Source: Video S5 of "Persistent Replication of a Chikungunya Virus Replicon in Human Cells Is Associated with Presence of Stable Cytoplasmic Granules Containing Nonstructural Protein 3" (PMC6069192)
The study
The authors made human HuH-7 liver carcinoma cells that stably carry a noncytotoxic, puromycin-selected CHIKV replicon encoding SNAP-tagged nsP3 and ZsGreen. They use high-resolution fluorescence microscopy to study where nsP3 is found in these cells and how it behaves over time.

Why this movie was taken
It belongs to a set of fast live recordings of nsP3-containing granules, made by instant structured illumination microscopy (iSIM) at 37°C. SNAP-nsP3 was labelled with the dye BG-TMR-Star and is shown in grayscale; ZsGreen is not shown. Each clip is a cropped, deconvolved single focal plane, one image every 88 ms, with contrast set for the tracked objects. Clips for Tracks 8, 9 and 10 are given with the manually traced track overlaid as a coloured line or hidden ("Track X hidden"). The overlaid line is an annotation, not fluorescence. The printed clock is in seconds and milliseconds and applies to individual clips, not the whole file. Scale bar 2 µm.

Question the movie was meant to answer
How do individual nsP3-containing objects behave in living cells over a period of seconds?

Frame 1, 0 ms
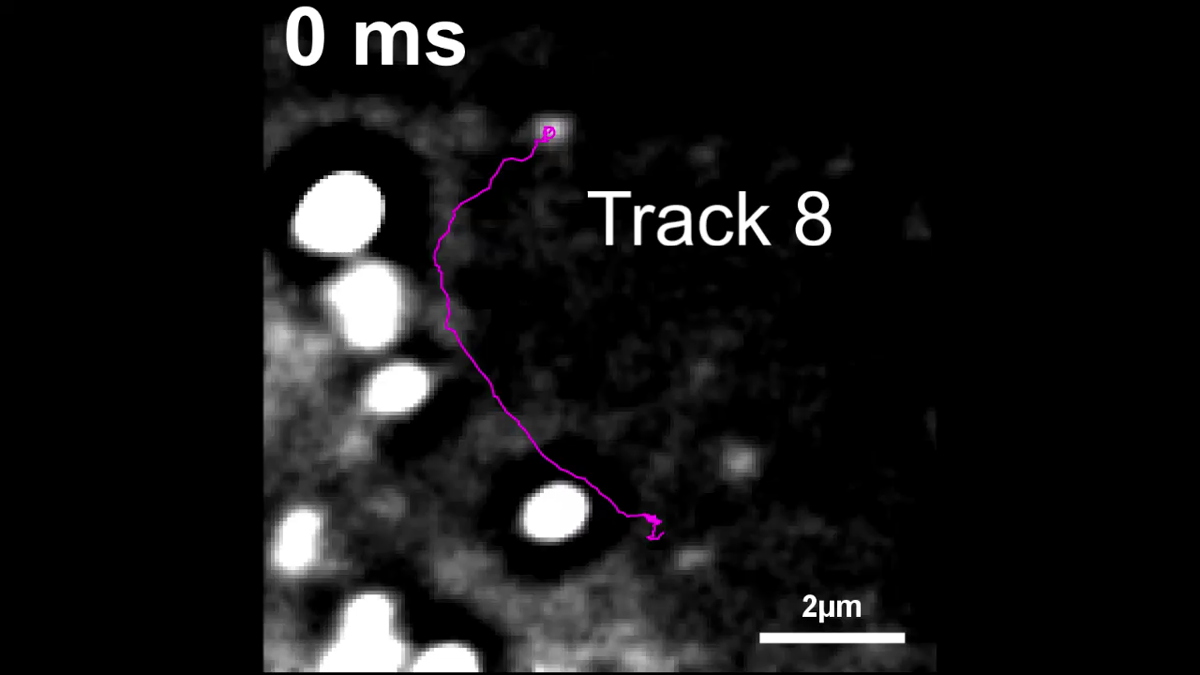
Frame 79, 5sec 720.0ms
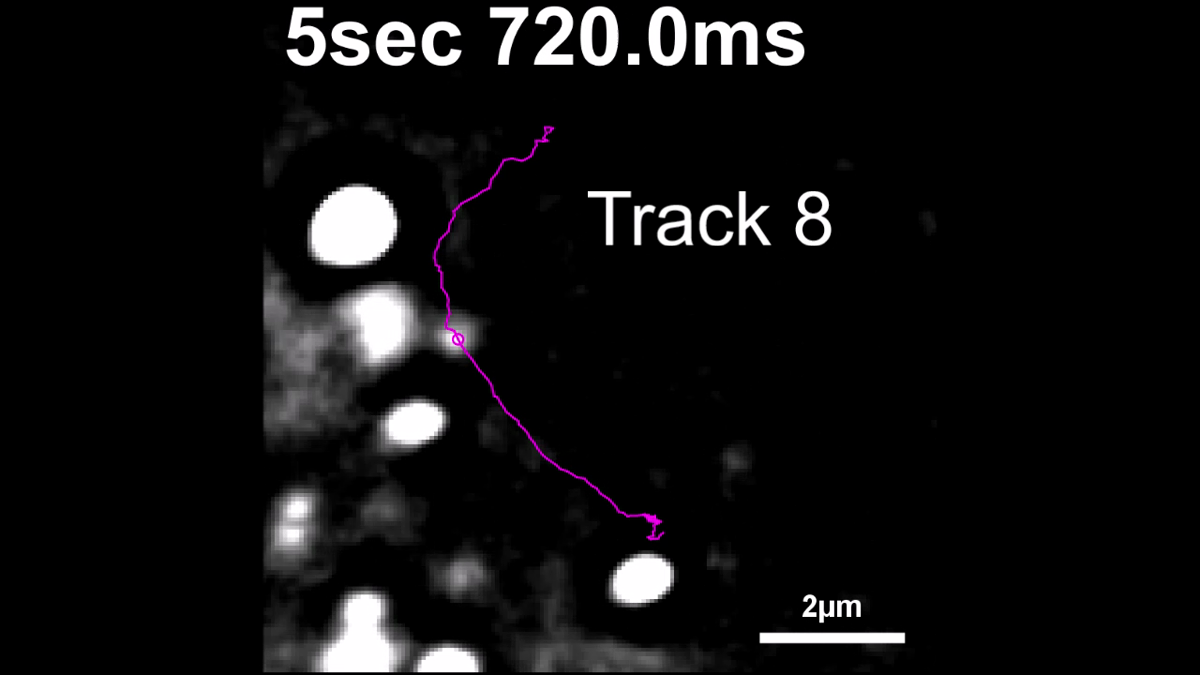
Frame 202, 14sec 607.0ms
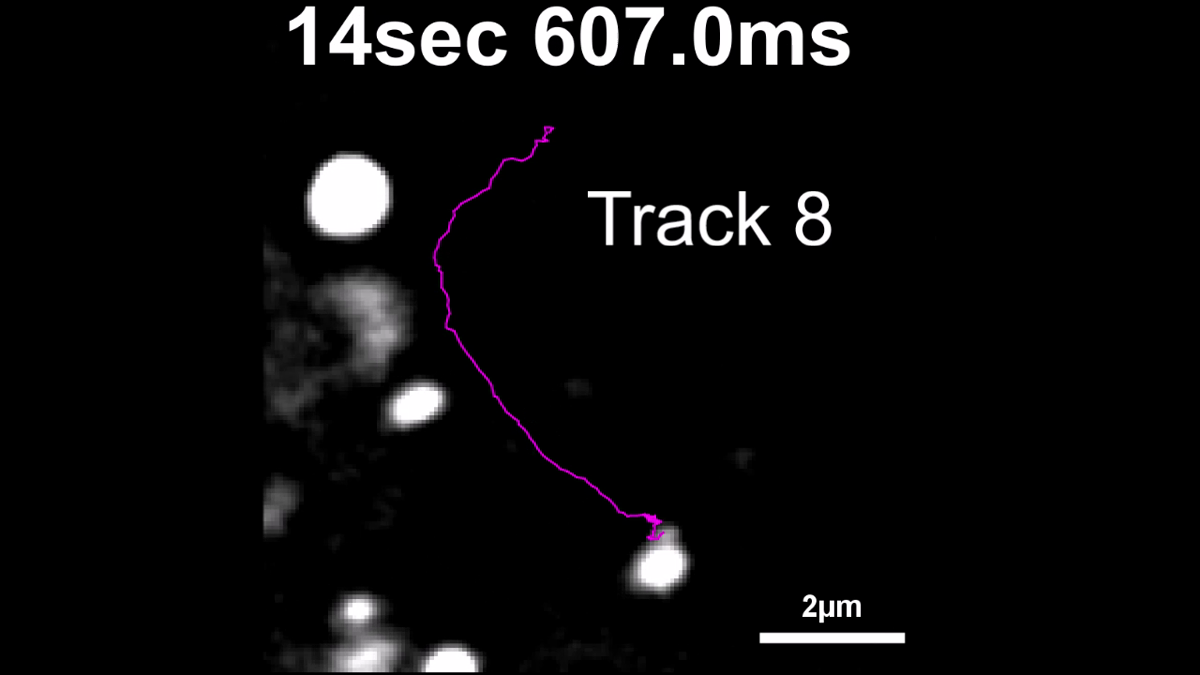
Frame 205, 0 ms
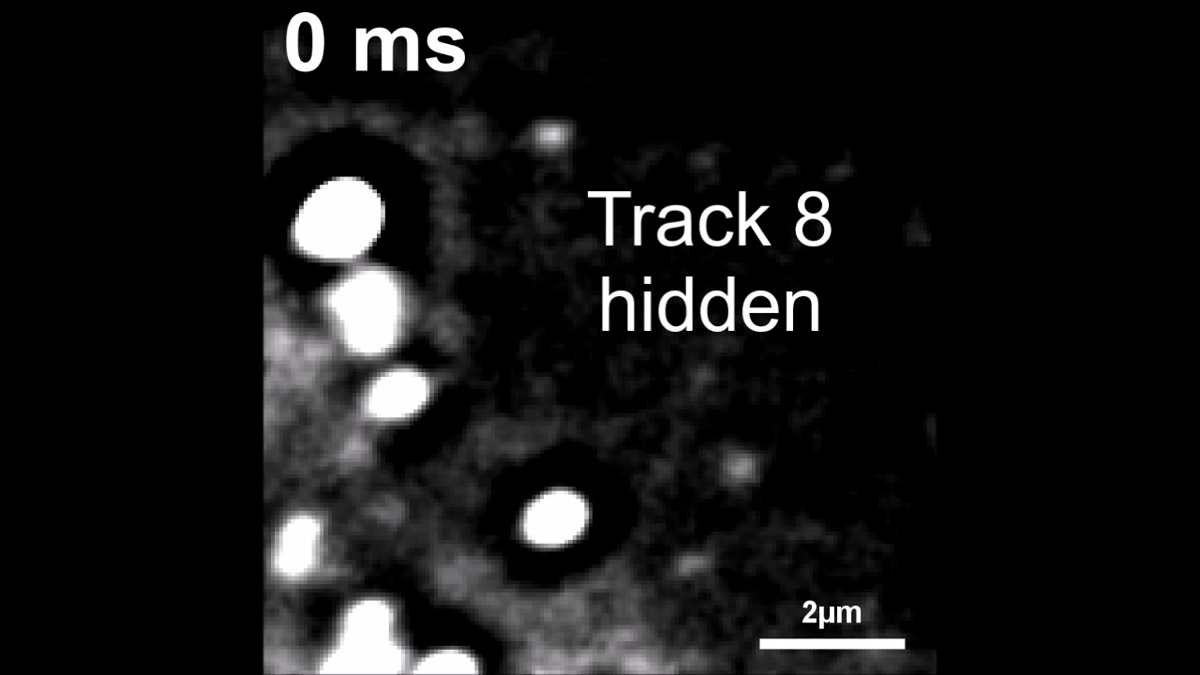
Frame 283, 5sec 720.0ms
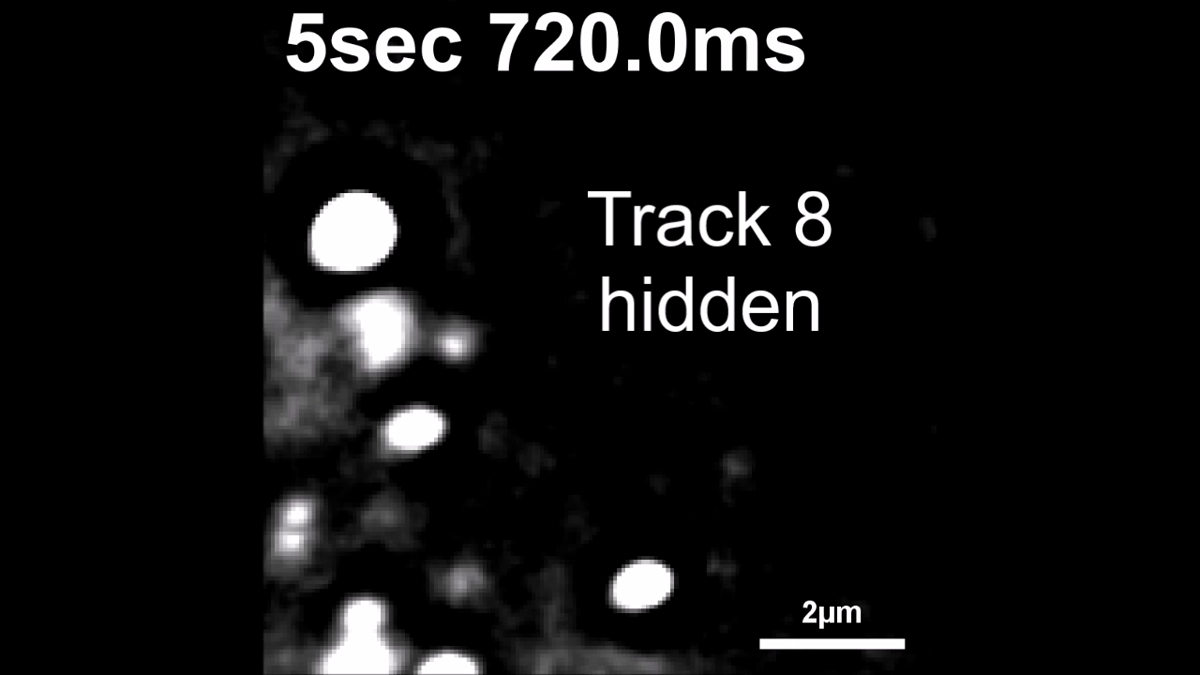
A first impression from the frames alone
A small nsP3 punctum switches from near-rest to a roughly 6 µm directed run, then stops abruptly. The frames show the punctum creep for about 1.8 s, run at about 1 µm/s, slow to about 0.4 µm/s beside the cluster, speed up again, then stop at about 10 s and jitter within a few tenths of a micrometre. Nearby large granules and a distant punctum do not follow it. Microtubule motors are known to move cargo at about this speed, so motor transport of an nsP3 assembly is the likely reading (inference; no cytoskeleton is labelled). The background does not predict which nsP3 bodies travel or why they stop.

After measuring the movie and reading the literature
A small viral-protein dot runs, slows, then stops
One faint dot of chikungunya protein nsP3 travels about 6 µm along a curved path at up to about 1 µm per second in a human cell and then stops near a larger granule; the authors already drew and tabulated this track, and what drives or stops the dot was not tested.

What drives this dot cannot be tested here: the clip has no filament or membrane label and the study used no inhibitor. What can be tested is the movement, and it is real.

In Track 8 one dim nsP3 punctum passes a cluster of large granules. Followed in the clip without the overlay, it creeps at 0.27 µm/s for 1.8 s, runs at about 1.0 µm/s, slows to about 0.55 beside the cluster, runs again at 0.85, and halts near 10.1 s. For the next 1.6 s its scatter is 0.05 µm. The authors' overlay circle shows the same slow-down and stop.

Field drift and diffusion do not explain the run. A distant punctum moves 0.06 µm in 10 s, and removing shared motion changes the second run from 0.85 to 0.83 µm/s. Net displacement of 5.2 µm exceeds all 20,000 random-direction versions of the same steps.

Several measurements go against the first reading. The start is a slow, partly directed creep, not rest. The neighbours are not still: the oval granule near the end point moves about 2 µm. The mean-squared-displacement exponent is 1.84 for the punctum but also near 1.6 for two slowly shifting granules, so it is not specific. When the punctum halts, it is still more than 1 µm from the oval granule's centre; they meet about 2 s later. Contact did not visibly cause the stop.

Nor is the pattern general. With one fixed rule, 6 of 11 iSIM tracks contain a run of at least 1 s, but only 2 of 11, Tracks 8 and 4, run and then stop for at least 1 s; Track 4 is about three times faster. The authors chose these tracks, so neither fraction applies to all granules. The TIRF movie was viewed, not measured.

Microtubule-motor transport of a membrane carrier is the likeliest cause, by inference from speed and persistence, from CellMask cotrafficking of other nsP3 spots in Fig. 6B, and from cited inhibitor work on Semliki Forest virus. That work assigns long jumps to large acidic vesicles and short movements to small ones, so a small punctum on a long path leaves actomyosin open.

The source paper already reports the movement: it draws Track 8 in Fig. 6A, lists 9.96 µm total, 5.71 µm net and 2.8 µm/s peak in Table 2, and discusses the actin and microtubule precedents. Only the detailed timing of one track is left. The finding is real, ordinary and in print.

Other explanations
Actomyosin-driven movement (about 12%): the paper cites blebbistatin-sensitive movement of small SFV nsP3 vesicles, which fits the size, but over about 2 µm, shorter than here. Needs inhibitors; not available.
Local flow, cell deformation or carriage by another moving organelle (about 8%): field-wide drift is excluded as the cause (0.85 to 0.83 µm/s after subtraction; far spot 0.06 µm), but the oval granule's own 1.8 µm corrected movement means local flow is not fully excluded.
Free diffusion (below 1%): rejected by the random-direction null and direction autocorrelation of 0.79 at a lag of about 2.3 s.
Tracking or display artefact (about 1% for the run): hidden and overlay clips agree. Positions after 11.7 s and the exact slow speed beside the cluster are affected.
Remaining few percent: unlisted causes.
Separately, docking at the oval granule as cause of the stop (about 10%): centres are still 1.2-1.4 µm apart at the halt and meet only about 2 s later, which speaks against it. End of a track, switching tracks and detachment are untested.

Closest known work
PMC6069192 (source, opened): nearest known; the same punctum drawn and tabulated. Left as new: only the phase-by-phase timing of one track and the 2-of-11 count.
PMC2897599 (Spuul et al. 2010, SFV; not in the open collection; known through PMC6069192, a check, and PMC8399458, opened): short movements, long jumps and immobile nsP3 vesicles with inhibitor tests; a different alphavirus, no CHIKV replicon.
PMC5515888 (opened, passages): same group's SNAP-nsP3 replicon; hourly time-lapse, no fast tracking in the passages read.
PMC5312085 (opened, passages): Sindbis live imaging; motility tracked for glycoprotein vesicles, no nsP3 run-stop in the passages read.
PMC13285845 (opened, passages): review; slower movement of CHIKV than SFV replication complexes.

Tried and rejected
Field drift as cause of the run: subtraction changes little. Diffusion: random-direction null. MSD exponent as proof of transport: rejected, since slowly shifting granules C and D also give 1.57-1.58. 'Run-stop is common': rejected, 2 of 11 tracks; my earlier looser count included Track 3, which never sustains 0.6 µm/s, and Track 10, whose pause is too short. A faint tube along x about 450 as a tether: a rim is already there in the first frame at the edge of the large granule's dark deconvolution halo, so not counted. A second dim punctum moving toward the same path at 10.6-14 s: not shown to share the track. Automatic positions after 11.7 s: rejected. Overlay-derived net displacements: rejected as measurements.

